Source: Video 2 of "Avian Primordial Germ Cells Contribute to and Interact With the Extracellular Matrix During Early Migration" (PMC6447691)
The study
The authors use transgenic Japanese quail embryos, single-cell RNA sequencing, staining and live imaging to examine how early migrating primordial germ cells (PGCs) relate to the surrounding extracellular matrix.

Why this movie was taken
It is part of the live imaging of unperturbed embryos. It shows the central germinal crescent, an extra-embryonic region anterior to the embryo, at stage HH4. The line [Tg(hUbC:H2B-Cerulean-2A-Dendra2)] labels all cells: nuclei blue (H2B-Cerulean), cell bodies green (Dendra2). PGCs are typically larger and brighter than surrounding cells. Red is an injected anti-laminin antibody (31-2, AlexaFluor 555). Single panel, 20x confocal, dorsal view; each frame is a maximum projection of 3 optical slices (3.2 µm each). Stated interval 1.5 min, stated total 71 min; 45 frames at that interval would give about 66 min, so exact timing is slightly unsure. No printed clock. Scale bar 50 µm.

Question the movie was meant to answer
How do PGCs and the laminin matrix around them behave over time in the living germinal crescent, and how does each relate to the motion of the tissue?

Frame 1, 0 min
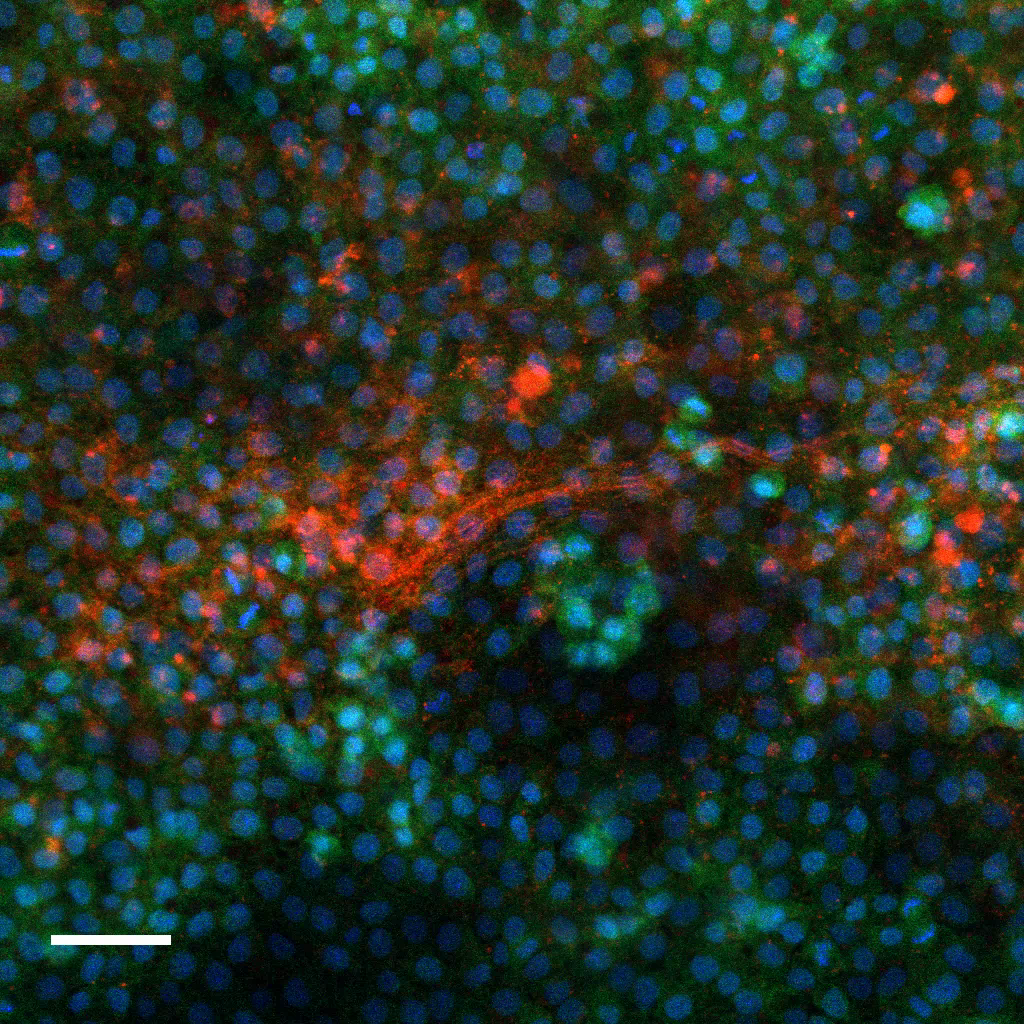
The germinal crescent at HH4 is a layered tissue: an epiblast sheet lies on a laminin-bearing basement membrane, with the hypoblast (endoblast) beneath it. Earlier work shows that avian PGCs leave the epiblast, reach this crescent and later enter the blood vessels. The early part of that journey could combine active crawling with passive carriage by moving tissue, and the matrix might be a fixed track or might itself be displaced. Following H2B-Cerulean nuclei, Dendra2 cell bodies and laminin together can separate these possibilities.

At the start, closely spaced nuclei mark a continuous sheet, and several compact, bar-shaped chromatin figures suggest that its cells are dividing. Laminin is uneven: parallel fibres form an arched bundle across the crescent, flanked by a patchier meshwork, while much of the tissue nearer one edge has little signal. The bundle probably belongs to the fibrous band of basement membrane described in this region of chick embryos. Large, Dendra2-bright cells, probably PGCs, sit singly or in small groups, some beside the fibres. A rounded cluster just below the arch may contain PGCs, but brightness alone cannot exclude clumped hypoblast cells. Intense laminin-antibody blobs may be antibody taken up by cells or trapped aggregates. The projection cannot establish contact between cells and fibres, and motion remains to be seen.

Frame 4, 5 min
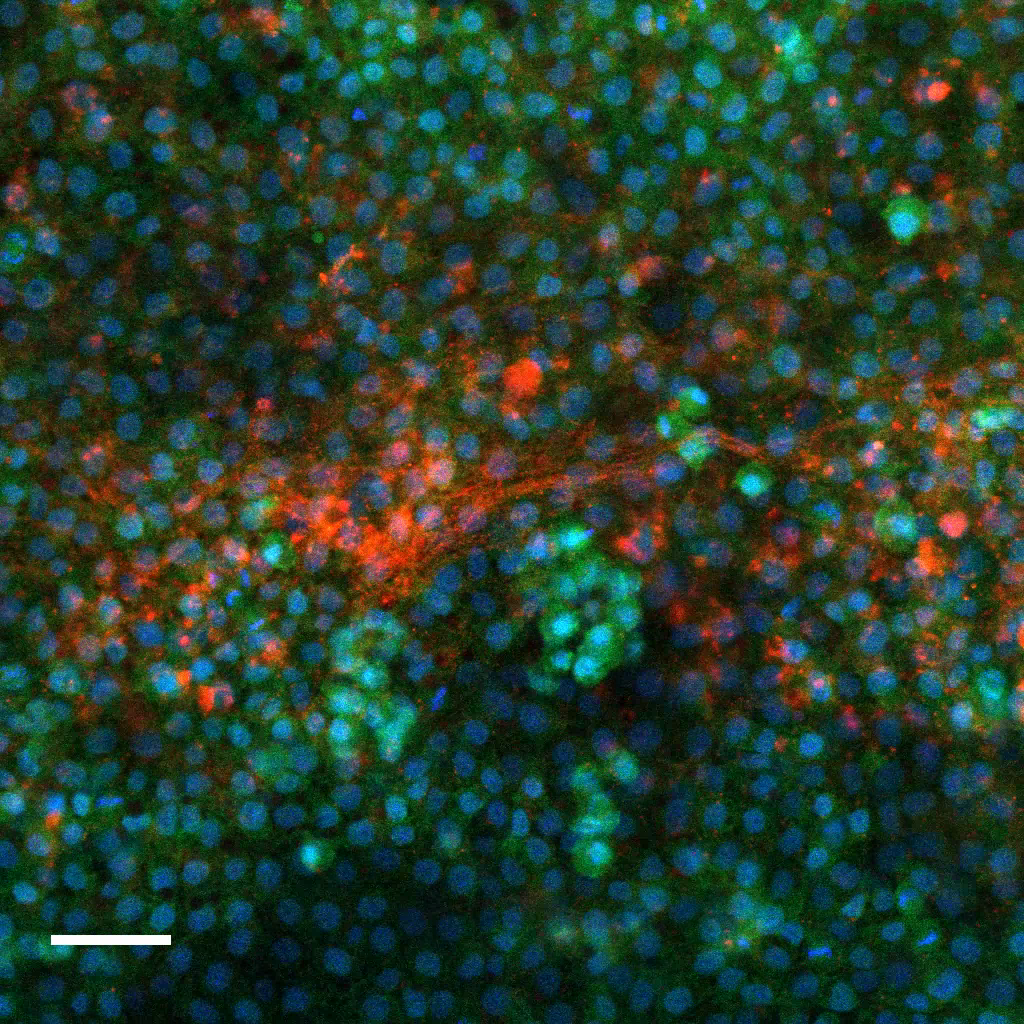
At least one probable PGC is moving independently of its surroundings, though displacements are still small. The isolated Dendra2-bright cell far from the fibres shifts about 8–9 µm, whereas the laminin-antibody aggregate beside it moves only about 3 µm. Its outline also changes from irregular to rounder, which would fit protrusive crawling, although tissue layers sliding past each other could carry it too. The bright cells next to the fibres move only about 4–5 µm, in broadly the same direction, so passive carriage remains possible for them.

The arched laminin bundle persists but looks straighter and more diffuse, perhaps as the tissue deforms. The cluster below it now resolves into more distinct rounded cells, and other bright groups and laminin patches appear nearby. A change in focal depth could account for these appearances, so they are not evidence of cell gathering or new matrix deposition. One metaphase-like plate persists beside the cluster, supporting ongoing division in the sheet.

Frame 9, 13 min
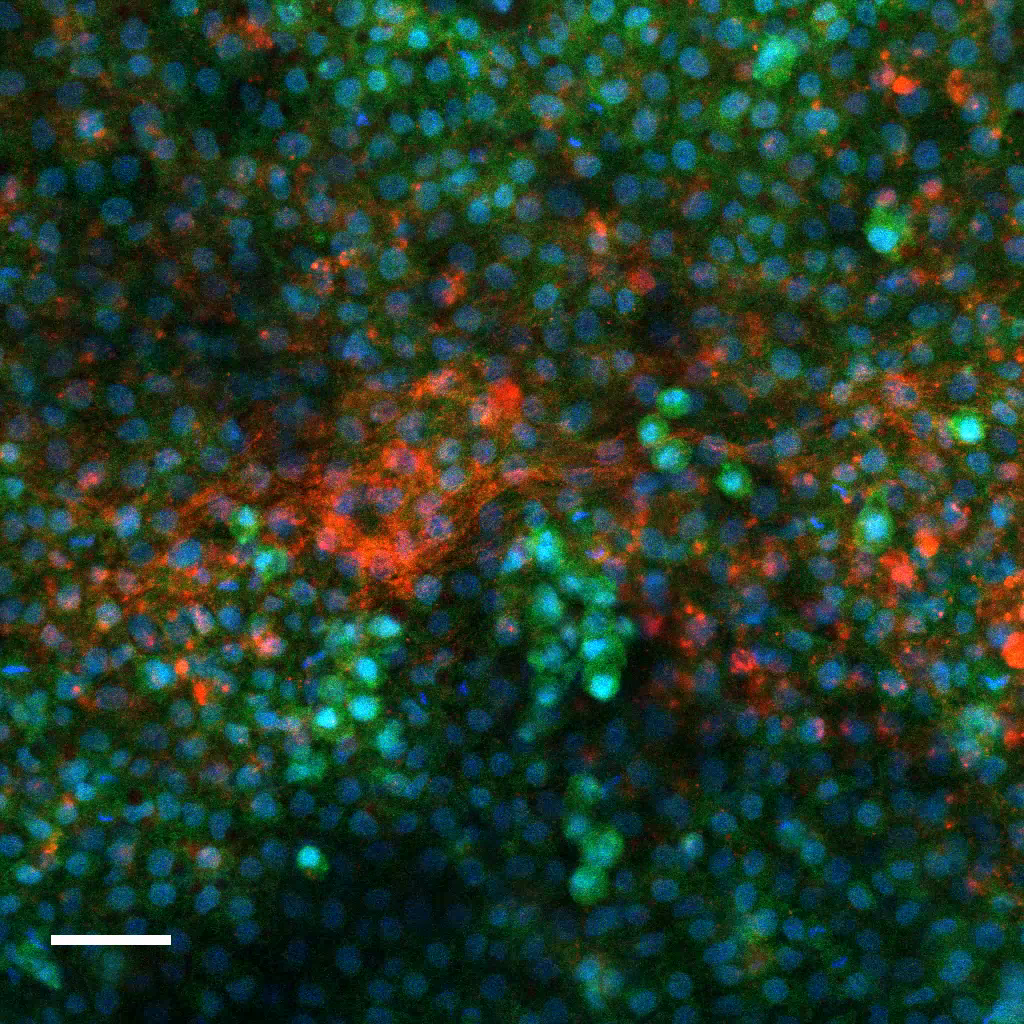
Probable PGCs and laminin are now moving together over a sheet of nuclei that hardly moves, so the laminin is not a fixed track. The three probable PGCs touching the arch in projection, and the single one beside them, shift about 8–10 µm and keep their spacing. Laminin aggregates on either side move 11–14 µm in roughly the same direction, toward the dense laminin patch, whereas most nuclei around them shift by only about 0–3 µm. A PGC- and laminin-bearing layer therefore seems to slide past another cell layer, probably the epiblast. The dense patch itself moves little while it broadens and its fibres bend more sharply. This suggests gathering or folding of existing matrix, since 8 min is short for deposition, though focal drift may contribute.

The large cluster behaves differently: it loosens and elongates, and its brightest rim cell moves about 9 µm away from the arch, against the drift of nearby laminin. Crawling or sliding of a separate layer could explain this. One bright cell beside the aggregates becomes pointed, possibly by protruding.

My earlier case for independent movement of the isolated cell is weaker: it moves about 10 µm here, but its reference aggregate moves about 15 µm, so different layers may be moving separately.

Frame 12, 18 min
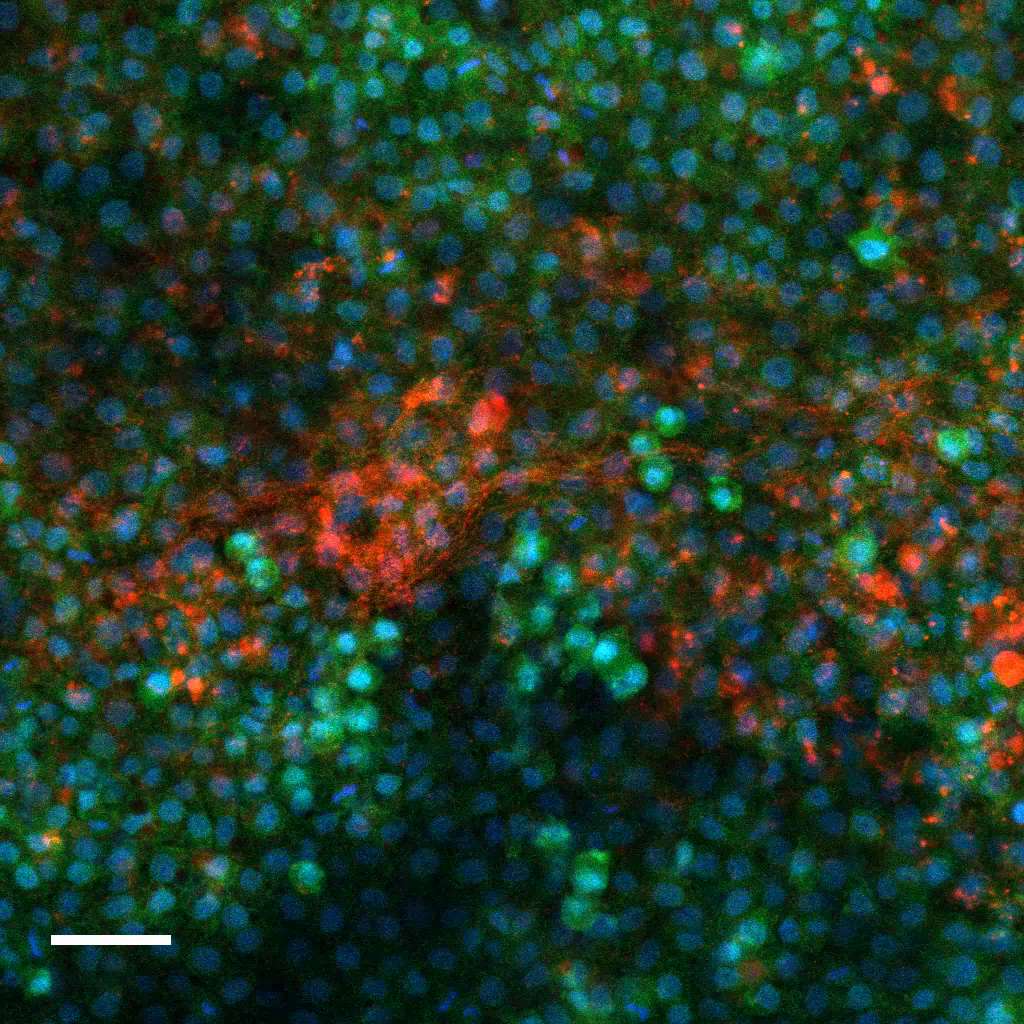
Probable PGCs and laminin keep moving together, and the nuclear sheet now shifts the same way, but by less. The three probable PGCs on the arch and the one beside them shift about 7–10 µm, with laminin fibres still threading past them; laminin aggregates farther along move about 8–11 µm in a similar direction. Nuclei around them shift about 3–6 µm, so the two layers still slip past each other. The dark gap within the dense laminin patch also shifts about 10 µm, so the patch is now clearly travelling, with its bent fibres intact, rather than staying in place as it seemed to earlier.

The large cluster keeps loosening. Its outermost bright cell swings sideways, mostly in the last 1.5 min or so, against the drift of nearby laminin and farther than its neighbour. That favours active rearrangement or release of adhesion within the cluster, although a focal change could exaggerate the gap.

The isolated cell spreads into an angular shape with several points, probably protrusions. It moves only about 7 µm, less than its reference aggregate, so it can be motile without outpacing the tissue.

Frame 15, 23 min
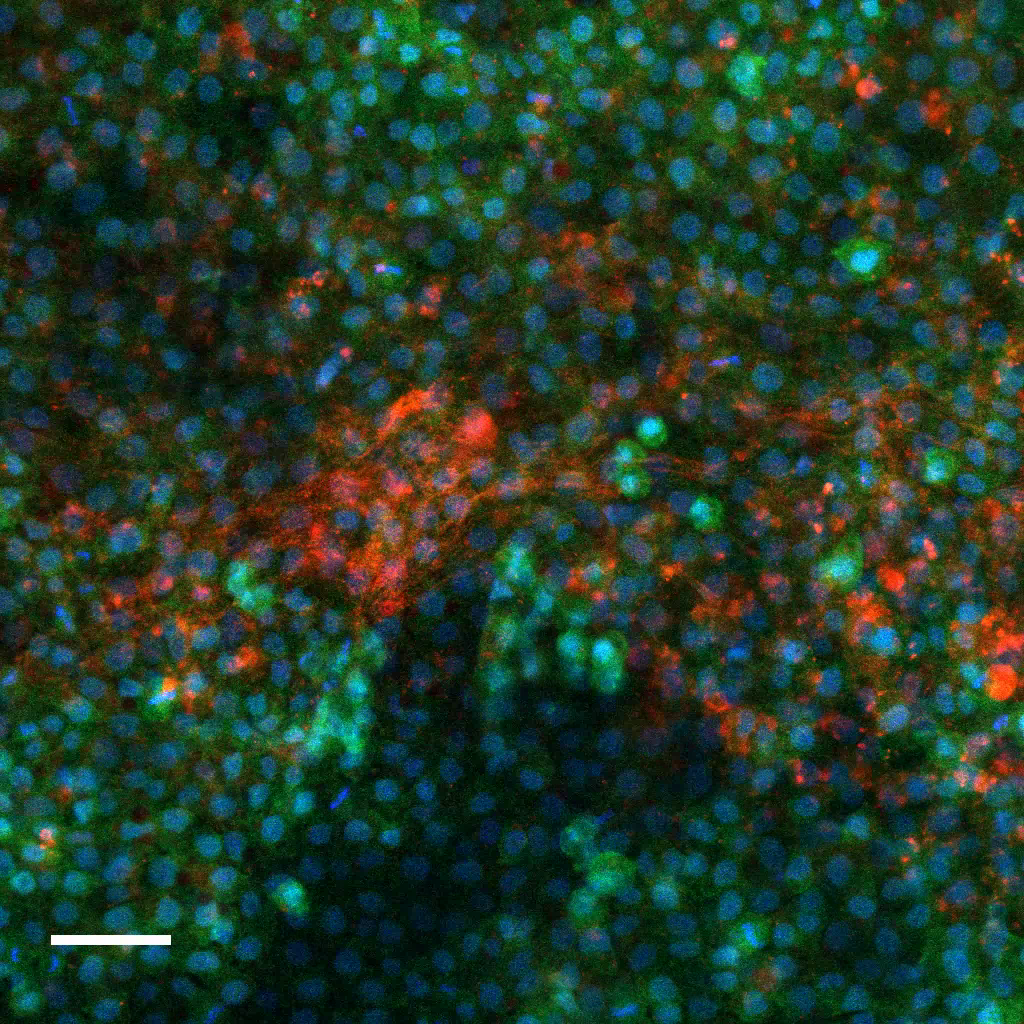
Cells and matrix keep travelling together, and the laminin patch is deforming as it goes. The probable PGCs on the arch shift about 8–9 µm and the one beside them about 11–12 µm, while laminin aggregates on either side move about 9–12 µm in a similar direction. The PGCs keep nearly the same arrangement with fibres still threading past them, as expected if they are largely carried with this matrix. The dark gap in the patch disappears by 21 min, leaving a denser, more streaked mass. Compression or folding could pull existing fibres together, though a focal shift might also hide the gap.

In the large cluster, the outermost cell swings back beneath its almost stationary neighbour, mostly between 19 and 21 min. This makes my earlier suggestion of released adhesion less likely; reversible rearrangement fits better. A straight boundary now marks the cluster's far side, probably the edge of a fold or separate layer.

The isolated cell becomes rounder and loses most of its points while moving only about 6 µm, so its shape changes still bring no clear advance over the tissue.

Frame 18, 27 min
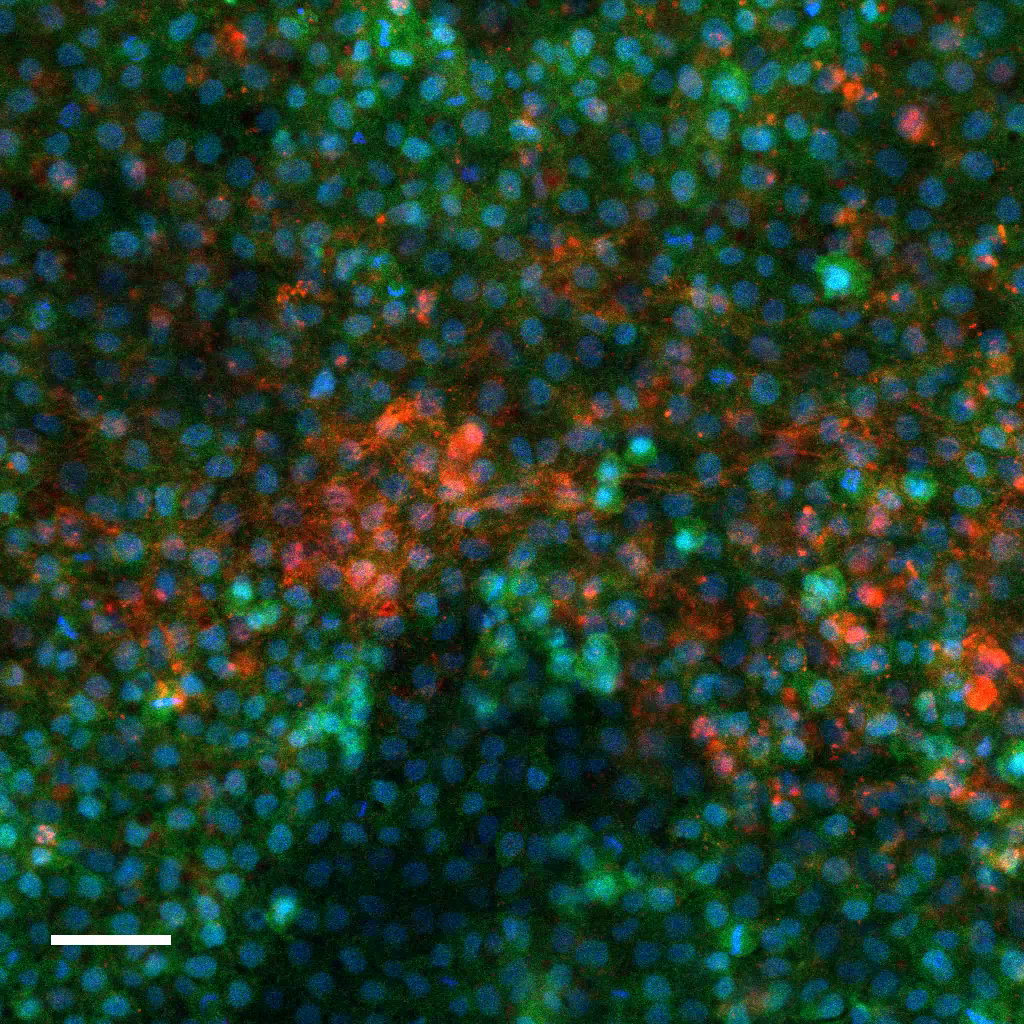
The crescent is converging unevenly: its matrix and cells move toward the laminin patch on one side, while the tissue beyond the patch barely follows. The three probable PGCs on the arch shift about 8–12 µm and the one beside them about 12 µm, close to the 10–11 µm of laminin aggregates on their side. The patch's upper parts move only 7–8 µm, and its lower tip and the matrix farther on move about 0–4 µm. Existing laminin should therefore be crowded together. Yet the patch looks more diffuse after 24 min and its fibres fade, so the dense mass I described earlier probably owed something to focal depth.

The probable PGC beside the aggregates loses the point at its trailing side by 26 min, probably by retraction, while keeping pace with the neighbouring laminin. The isolated cell broadens again and moves about 13 µm, near the 11 µm of an aggregate in that region. The large cluster stays almost in place, its outer cells now less distinct.

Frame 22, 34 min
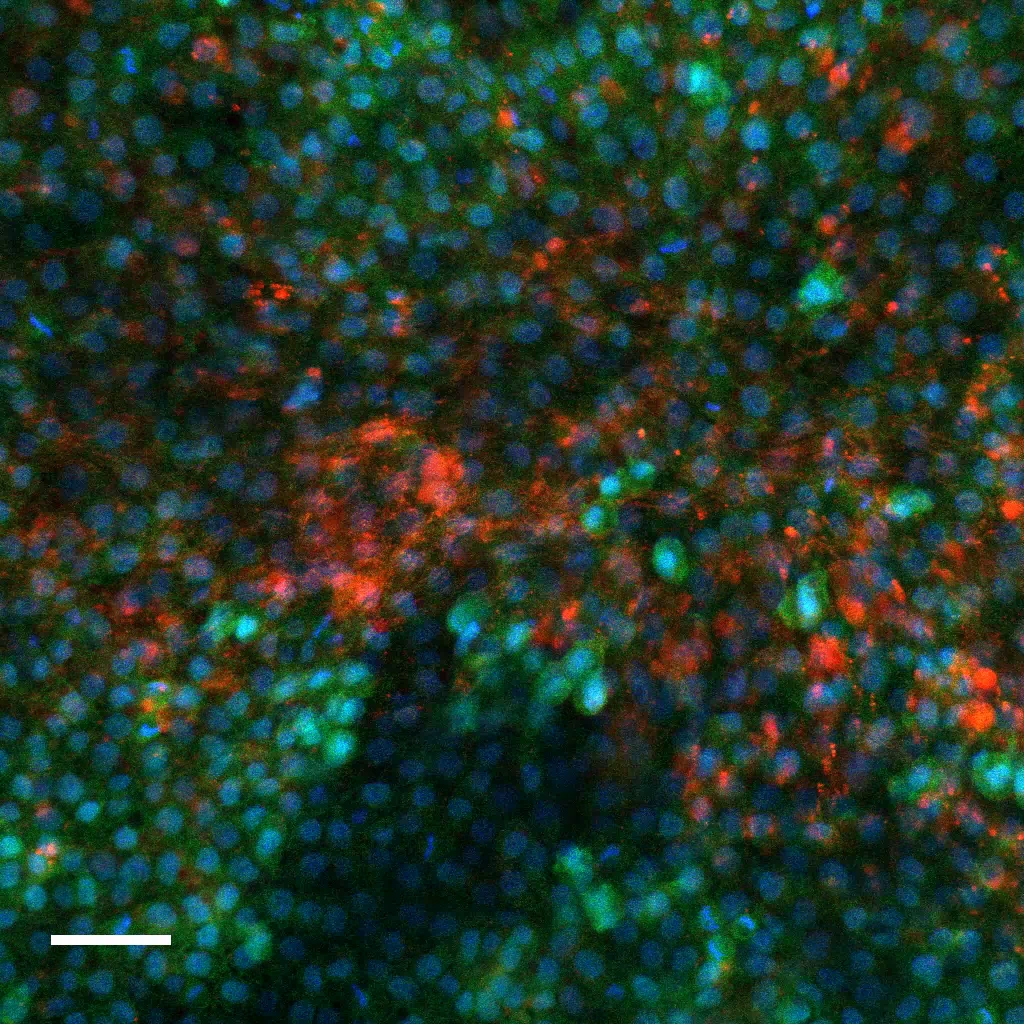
The probable PGCs are changing shape more actively while they still travel with the laminin. The large one among the laminin aggregates is round until 29 min, becomes pointed by 31 min, pushes out a knob by 32 min and is kite-shaped by 34 min. This fits protrusion and shape change by the actin cortex, yet it moves about 9 µm, close to the 10–12 µm of adjacent aggregates, so the protrusion brings no advance. The single cell below the arch becomes oval while travelling about 11 µm, close to that local drift.

On the arch, the three cells no longer keep their earlier spacing: the lower pair separates to about 15 µm, through crawling or uneven stretch of their surroundings.

Laminin on and below the arch keeps its earlier heading, while laminin above the arch now moves almost purely sideways along the crescent; the laminin patch travels about 7–18 µm, including its formerly slow lower tip. Most nuclei around the PGCs shift only about 2–5 µm, so the layers still slip. Just below the arch, a strip poor in laminin is beginning to widen. Fading arch fibres and sharper cluster cells probably reflect a focal change, so neither fibre loss nor cell emergence is established.

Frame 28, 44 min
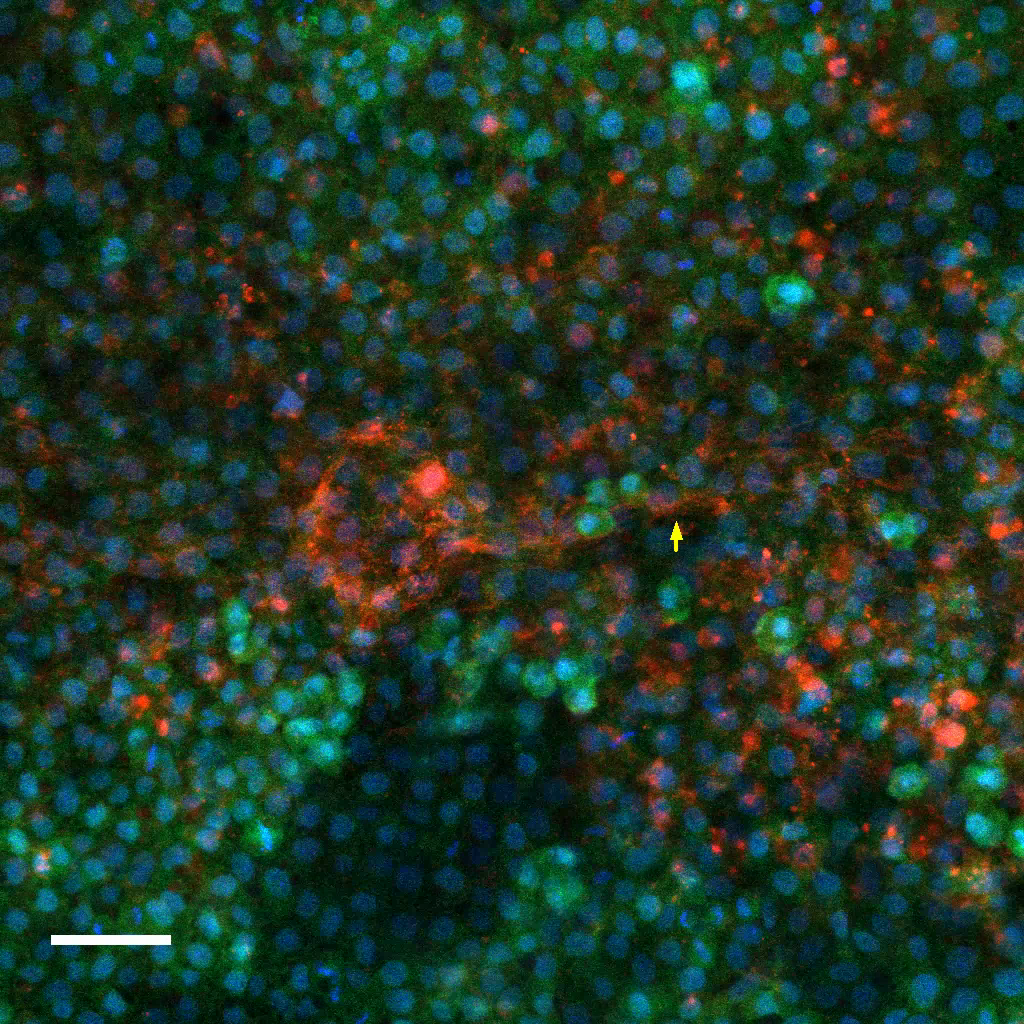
The laminin-bearing layer is parting along the lower edge of the arch, while nuclei of the sheet remain visible across the gap. The three probable PGCs on the arch shift only about 3–8 µm, while the single cell below them moves about 16 µm away, with nearby laminin aggregates moving about 14–15 µm. The laminin-poor strip between them, already open by 35 min, widens from about 25 to nearly 40 µm, bordered by the laminin strand the authors' arrow marks. The matrix has probably begun to part or shear here as its two sides move at different speeds; because nuclei still fill the gap, the whole tissue is not visibly torn.

The PGCs on the arch stay with the slower laminin and those below travel with the other side, as expected of mostly passive carriage. The large PGC among the aggregates loses its knob and rounds up by 37 min, yet moves about 14 µm, so this displacement needs no lasting protrusion.

Arch fibres sharpen again, supporting a focal cause for their earlier fading. The patch now resolves into a fibrous ring around a weaker centre, through stretching or a changed optical plane.

